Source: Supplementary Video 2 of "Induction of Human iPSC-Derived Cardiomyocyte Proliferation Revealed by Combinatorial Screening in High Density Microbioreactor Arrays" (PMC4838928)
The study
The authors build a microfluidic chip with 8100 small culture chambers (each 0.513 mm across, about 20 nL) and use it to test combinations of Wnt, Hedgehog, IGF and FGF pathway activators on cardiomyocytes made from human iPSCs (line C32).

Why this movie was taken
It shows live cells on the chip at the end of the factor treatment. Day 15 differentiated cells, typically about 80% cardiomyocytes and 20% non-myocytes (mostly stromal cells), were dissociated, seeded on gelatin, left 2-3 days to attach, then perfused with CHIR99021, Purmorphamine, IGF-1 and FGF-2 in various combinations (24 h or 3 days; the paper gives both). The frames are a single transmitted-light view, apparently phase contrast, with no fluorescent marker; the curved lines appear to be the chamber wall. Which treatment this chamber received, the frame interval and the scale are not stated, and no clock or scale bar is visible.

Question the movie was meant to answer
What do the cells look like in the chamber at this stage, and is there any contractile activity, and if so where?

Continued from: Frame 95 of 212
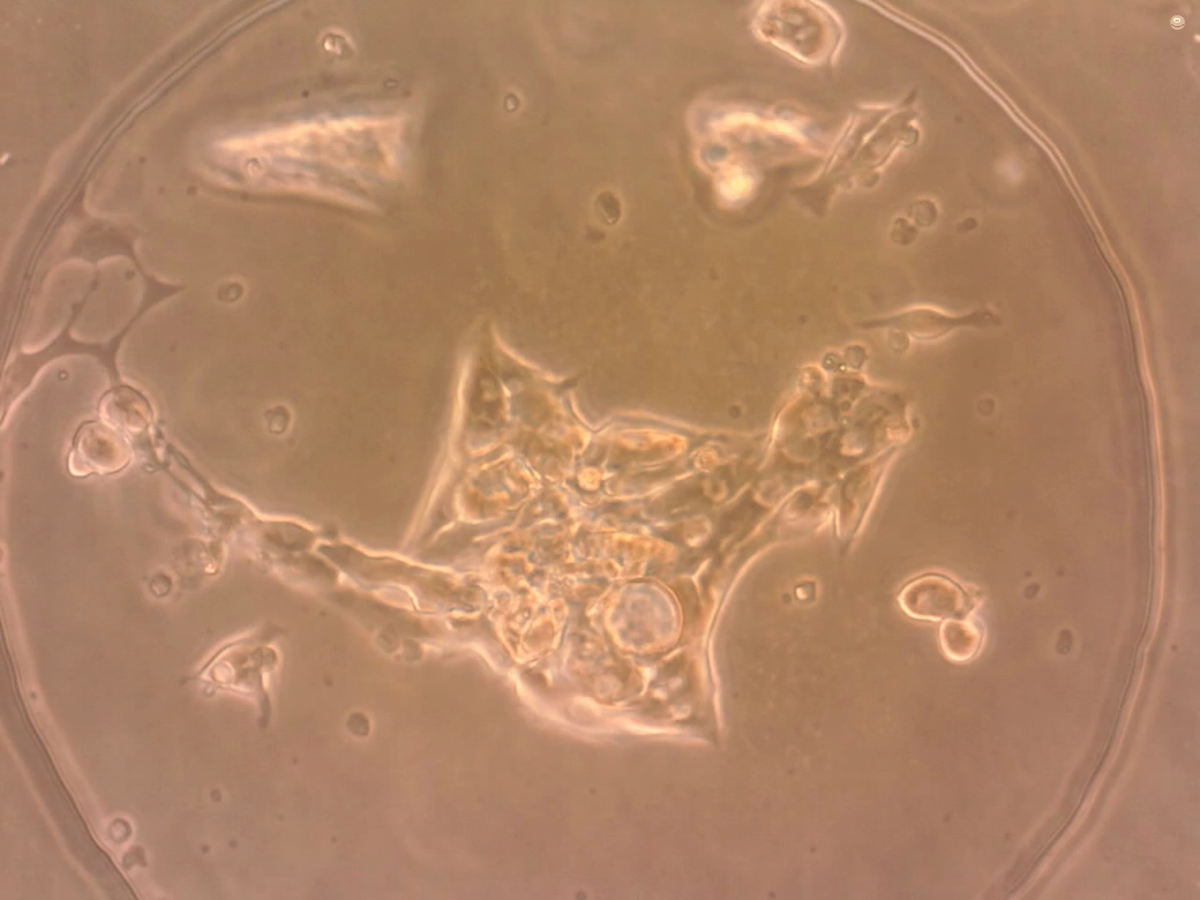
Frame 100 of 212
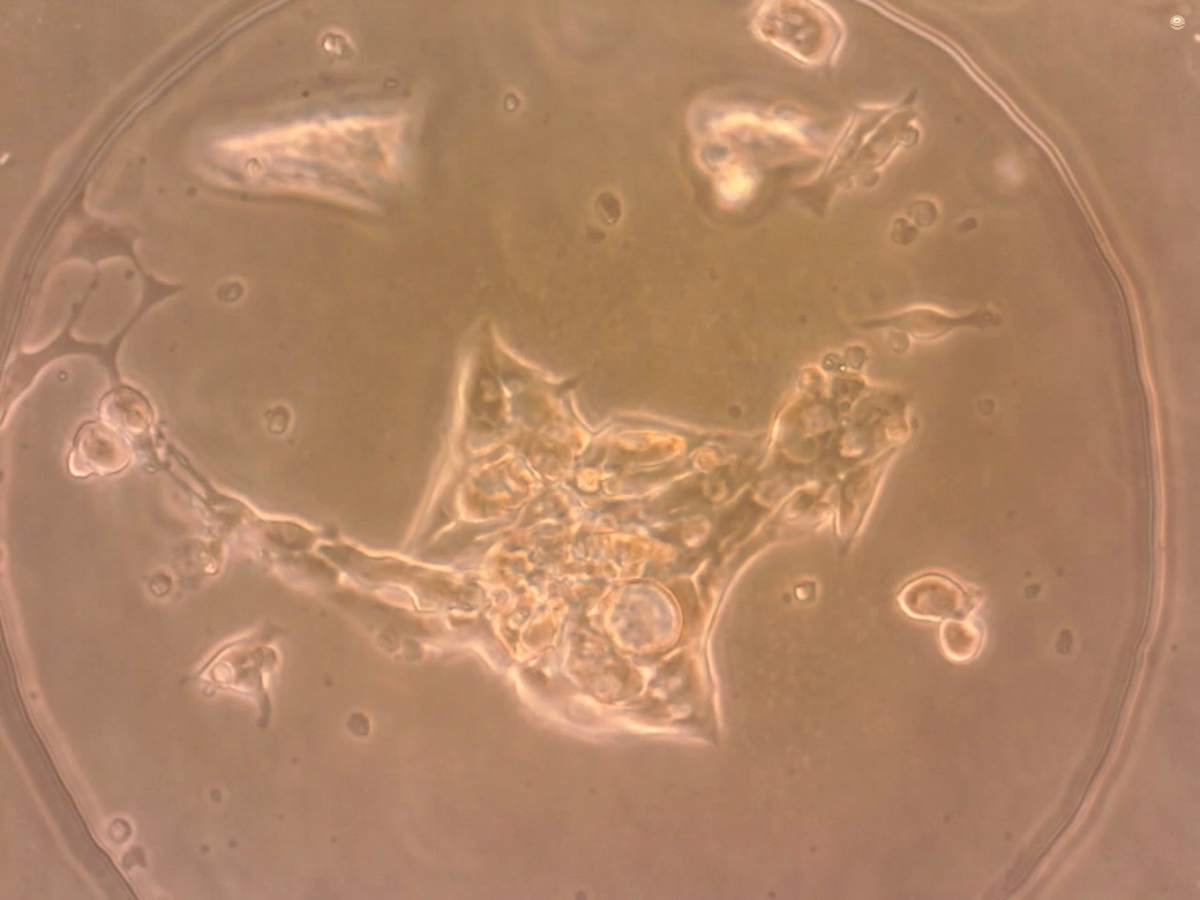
The island contracts for a second time, and the same cells move along the same paths. By frame 97 about a quarter of the shortening has occurred, and by frame 98 nearly three quarters. Cells above the large round body and the concave edge facing the side cluster are drawn toward the middle, the root of the cord is pulled in, and the edge on the cord's side converges from the opposite direction. The pattern matches the first beat closely, with cells under the upper concave edge again drawn down at the start.

The steepest change comes 69 frames after the one near frame 29. A second contraction with the same geometry strongly supports spontaneous, paced beating of coupled cardiomyocytes over slow rearrangement or random encoding changes. The onset is nearly simultaneous across the island, cord and side cluster at this frame spacing, so I can't locate the pacemaker or measure conduction. The wedge-shaped group and the small branched cell below the cord stay relaxed, so the impulse does not reach them.

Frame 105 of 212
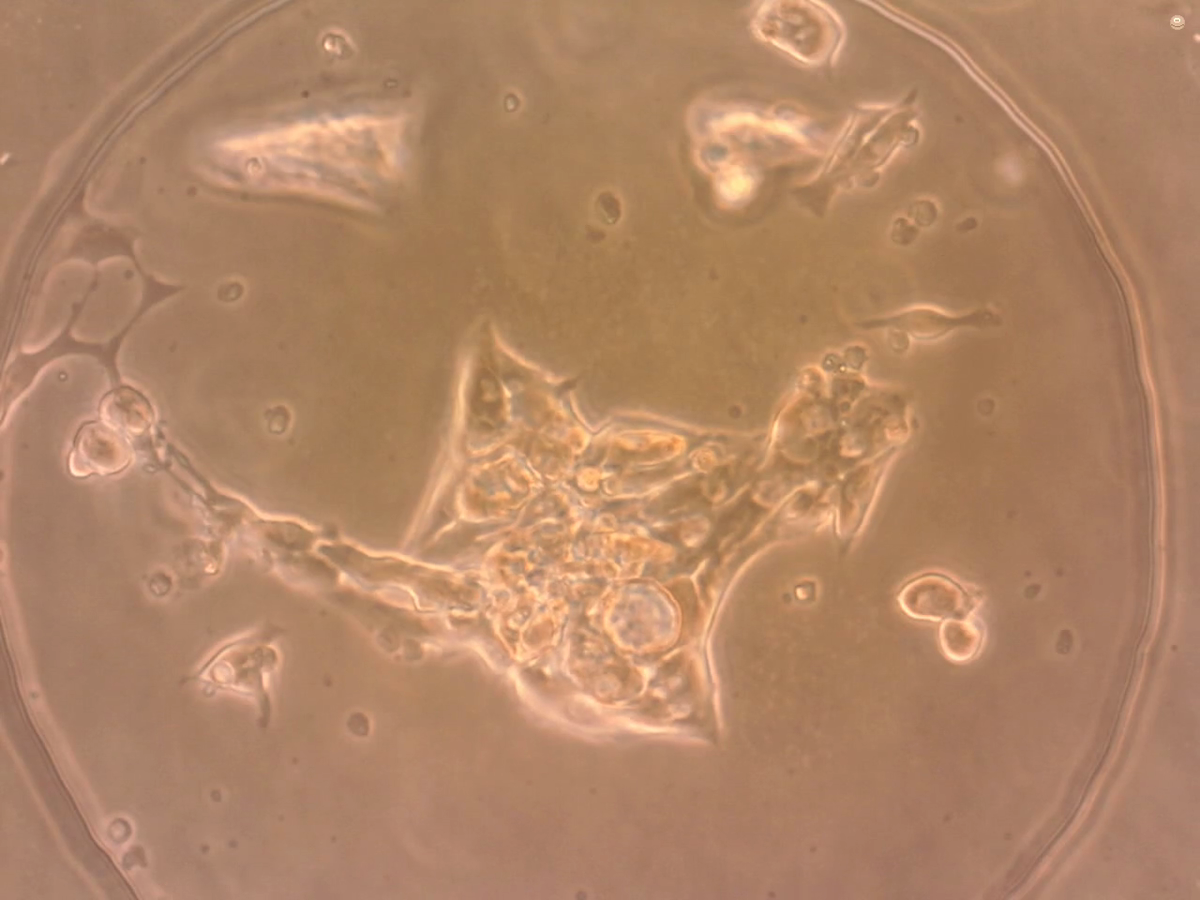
The island reaches nearly full contraction, going from about 73 percent of its peak shortening at frame 100 to 99 percent at frame 105. The upper corner barely moves because its adhesion holds, while the edge below it bends inward and the cells inside close toward the middle. Cells under the upper concave edge are already swinging back up after their first downward pull, as they did in the first beat, so the unequal timing of regions within the island also repeats.

The separate wedge-shaped group starts its own contraction at about frames 103 to 104 and is halfway through it by frame 105. Its first contraction started well before the island's, at frame 6; this one starts about six frames after it. The change of order means that the two are not locked to a common impulse. They have no visible cellular bridge, and in other cultures independently beating cardiomyocytes synchronised after making contact (PMC517946), so missing electrical contact is the likely reason.

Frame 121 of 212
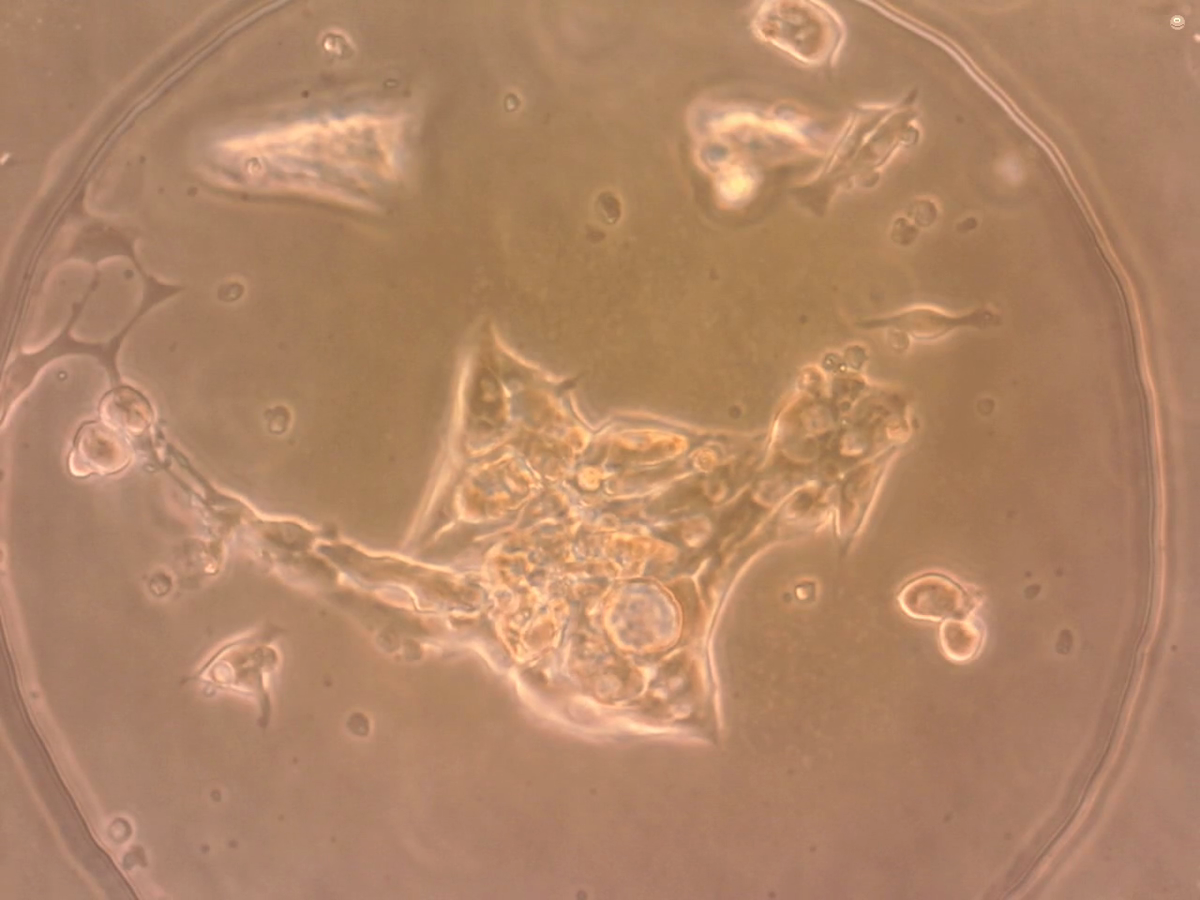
The island passes its second peak and relaxes, completing a second full beat. Shortening is greatest near frame 108, remains close to it through frame 110 and is down to about 40 percent by frame 121. The concave edges move outward, the cord slides back and the side cluster separates from the middle again. The rounded cell beneath the large round body returns as part of this wider relaxation, rather than twitching on its own. Contraction rises within about 10 frames and release takes longer, the usual asymmetry of a cardiomyocyte twitch.

The wedge-shaped group is half a beat behind. It reaches full contraction near frame 113 and is still about 90 percent shortened at frame 121, while the island is already well into relaxation. Its long plateau suggests slower calcium removal or a longer action potential than in the island, but nothing here reports either. The small branched cell below the cord is just starting to pull in again at frame 121.

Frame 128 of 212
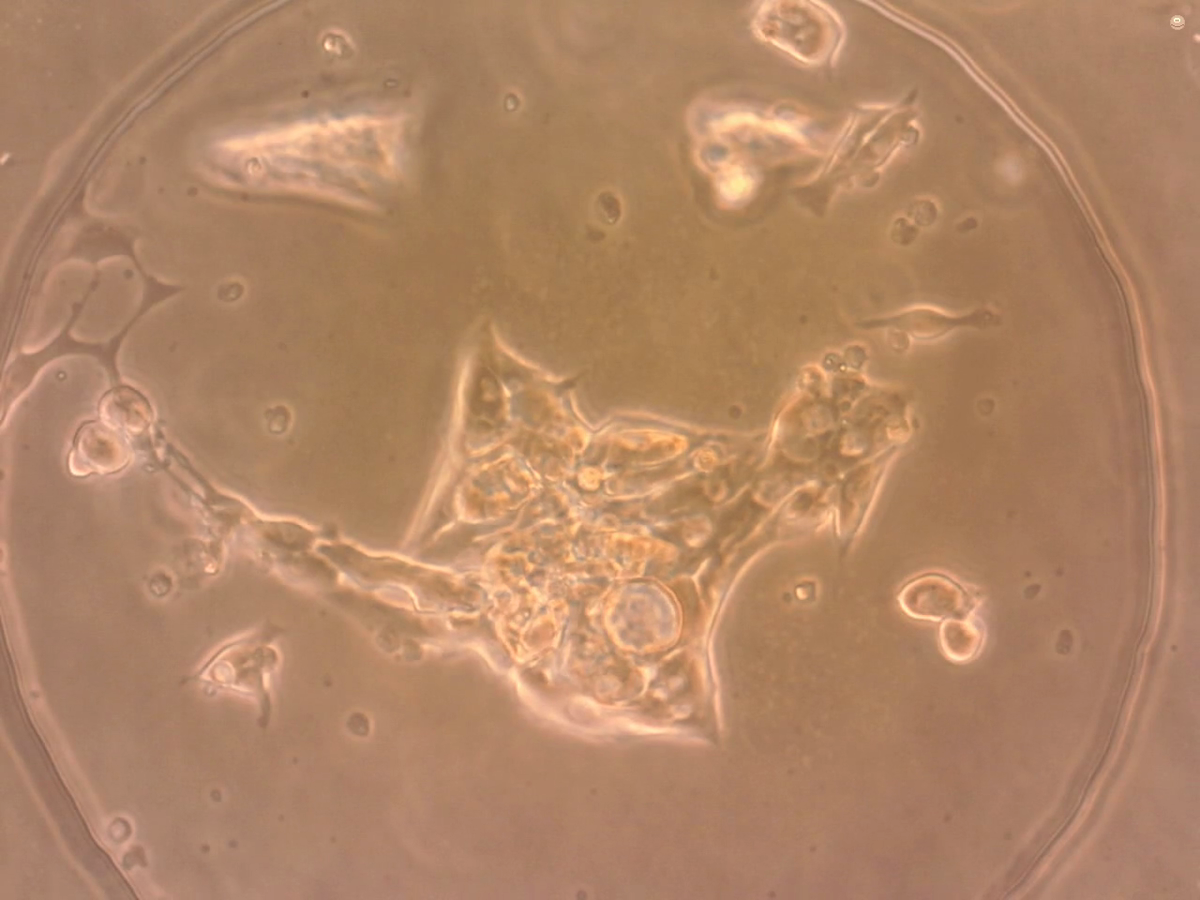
The small branched cell below the cord twitches for the second time. Its lower side is drawn inward to a peak at about frames 124 to 125, and over a third of the movement is undone by frame 128. The same parts of the cell move as near frame 49, and the start comes about 77 frames after its first, so this is probably a spontaneously beating cardiomyocyte. The island's interval was 69 frames, and this cell follows the island's onset by about 25 frames instead of 17, which argues against a fixed delay from a shared impulse.

The island continues to relax, from about 40 to 20 percent of its peak shortening, and its outer edges approach their resting positions. The wedge-shaped group has also started to lengthen and is about halfway back. Three groups in one chamber are therefore in three different phases: one twitching, one late in relaxation and one in the middle of it. They share the same medium, so differences in their pacemakers and the lack of contact probably set them apart.

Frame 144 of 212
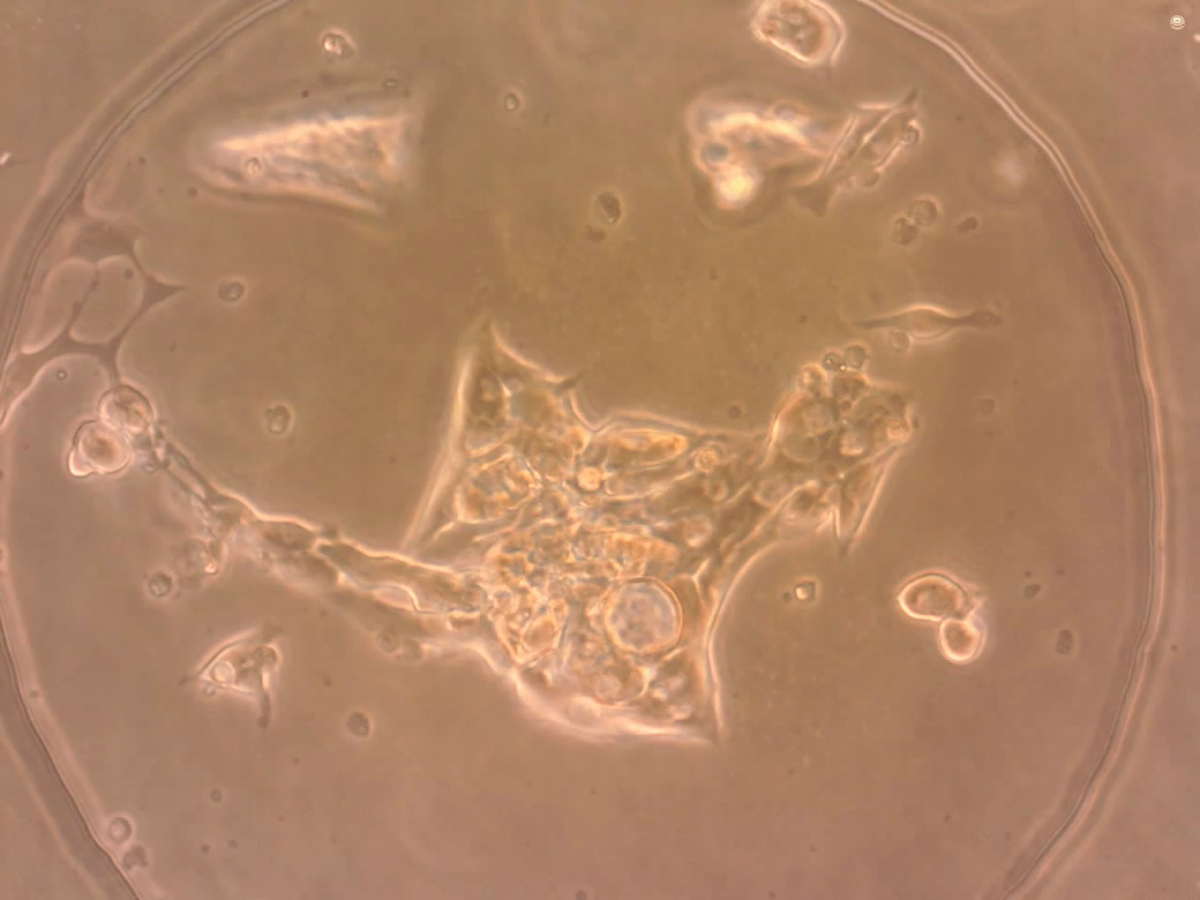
The island completes its relaxation and settles into a second diastole. Only about a tenth of the shortening is left at frame 144, with the concave edges, corners and cord back close to their resting positions. The wedge-shaped group lengthens from about half contracted to almost fully extended, and the small branched cell below the cord returns too. No contraction starts in any of these three groups, so the interval shows passive recovery and calcium clearance rather than a new beat.

The rounded cell under the large round body may look broader at frame 144, but that frame carries an encoding refresh affecting the whole picture. It is not evidence of a twitch. One further candidate lies by the wall near the top: a bright rounded cell whose rim began to change from about frame 25 and slowly recovered starts a similar change here at frames 143 to 144. It could be a slowly beating cell changing height or shape, but part of the jump coincides with the refresh, so I hold this loosely.

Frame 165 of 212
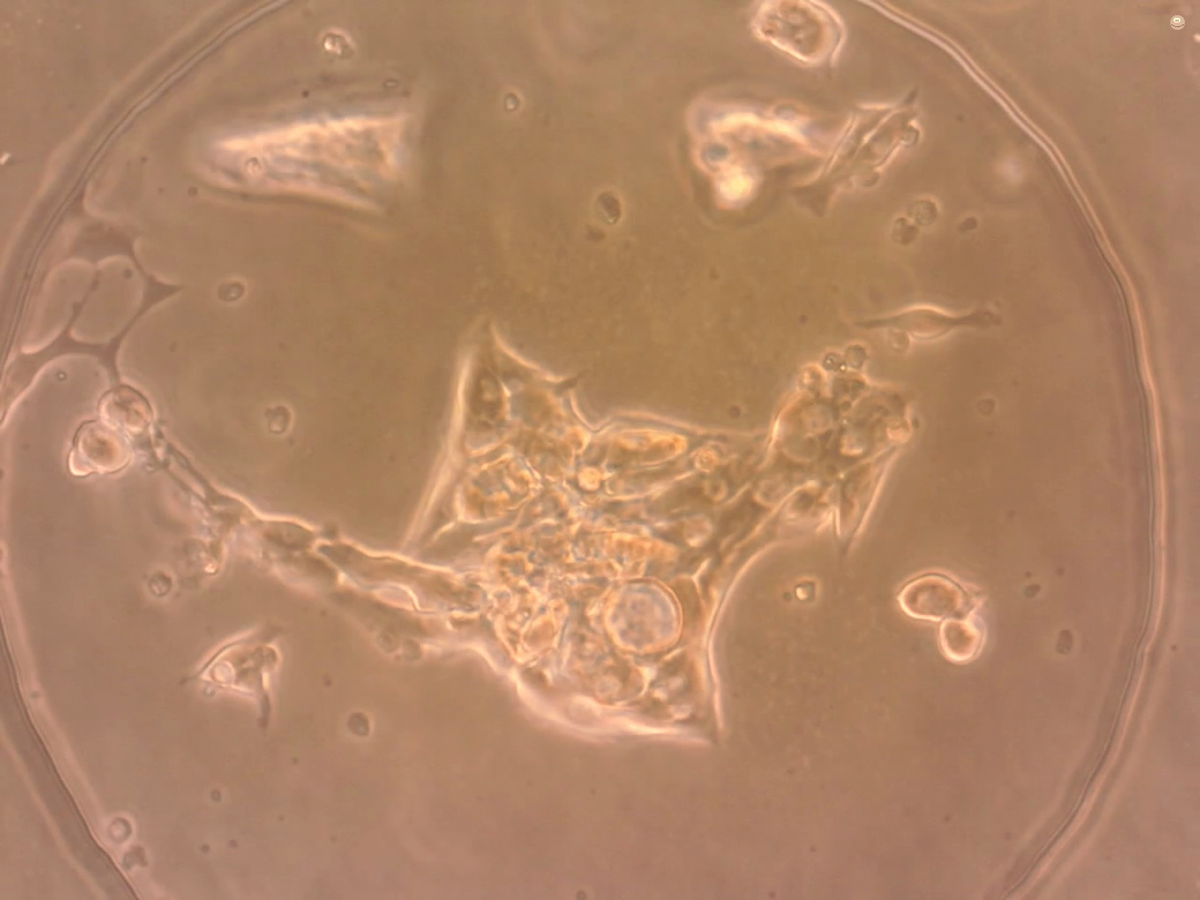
The island rests in diastole through frame 164. Its left edge, upper corner and interior cells hold still, and the rounded cell beneath the large round body does as well. Standing actomyosin tension still curves the edges, but no sarcomere twitch adds to it. The wedge-shaped group and the small branched cell below the cord are also quiet, so the chamber is nearly motionless. The bright rounded cell by the wall continues its slow change until about frame 157 and then starts to recover; a weak, slow contraction is possible, although it may only be changing shape.

At frame 165 the lower island begins to tighten by about a tenth of a full beat, first visible in the patch near the cord junction. If a contraction follows, it will have started about 69 frames after the second. The first two onsets had the same spacing within a few frames, and such regularity would suit a single dominant pacemaker site driving coupled cells.

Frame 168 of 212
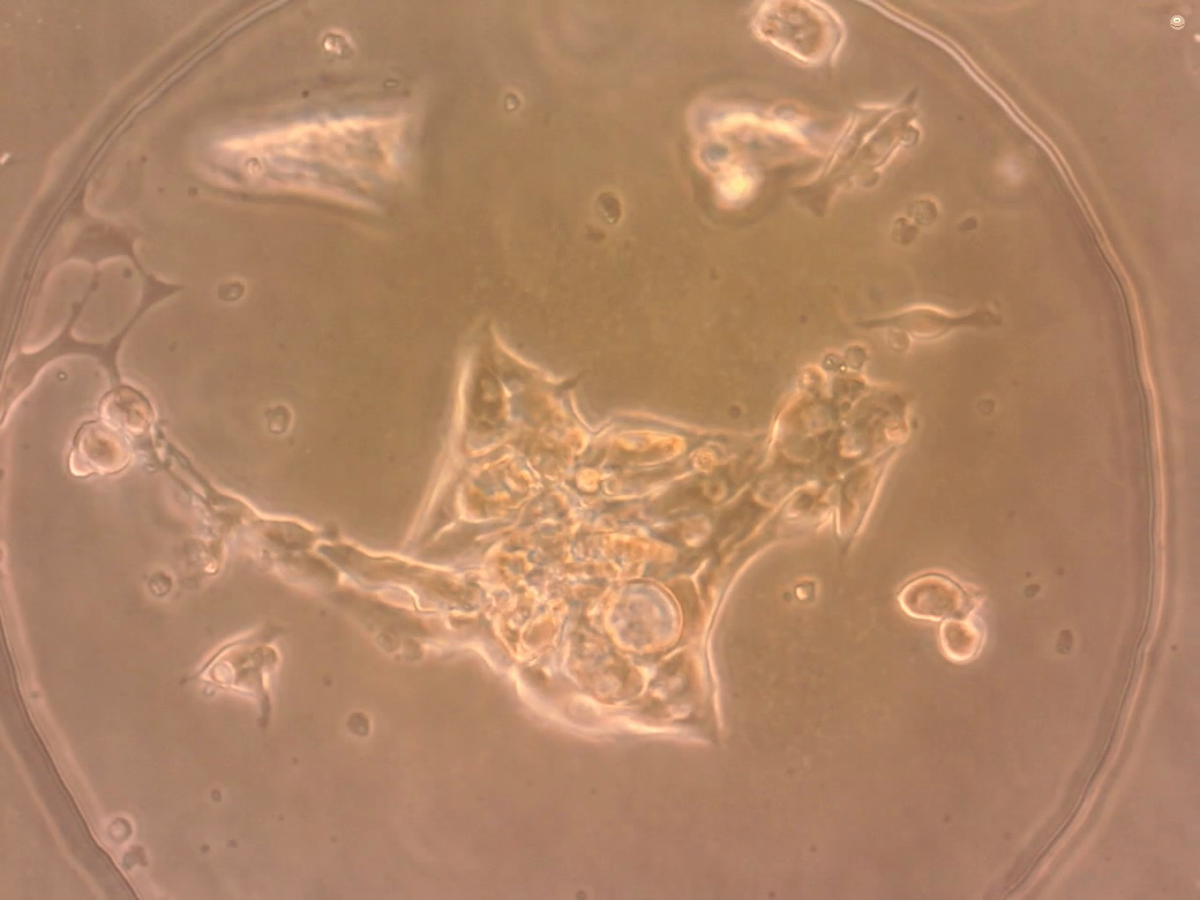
The island contracts for the third time. At frame 166 it has made about a fifth of its shortening and at frame 167 about three quarters. The steepest step falls 69 frames after that near frame 98, which itself came 69 frames after the step near frame 29. Three onsets so evenly spaced establish a regular beat. At 30 frames per second this would be 2.3 seconds, or about 26 beats per minute, within the 12 to 66 recorded from single human iPSC-derived cardiomyocytes (PMC3984432).

Cells above the large round body and the concave edge facing the side cluster again move toward the middle, the cord root and its far rounded cells are pulled in, and the side cluster follows. The fastest region is not the rounded cell under the body, which moves with everything around it. Cells under the upper concave edge again dip before their return. The wedge-shaped group and the small branched cell below the cord remain relaxed, as at the start of the second beat.

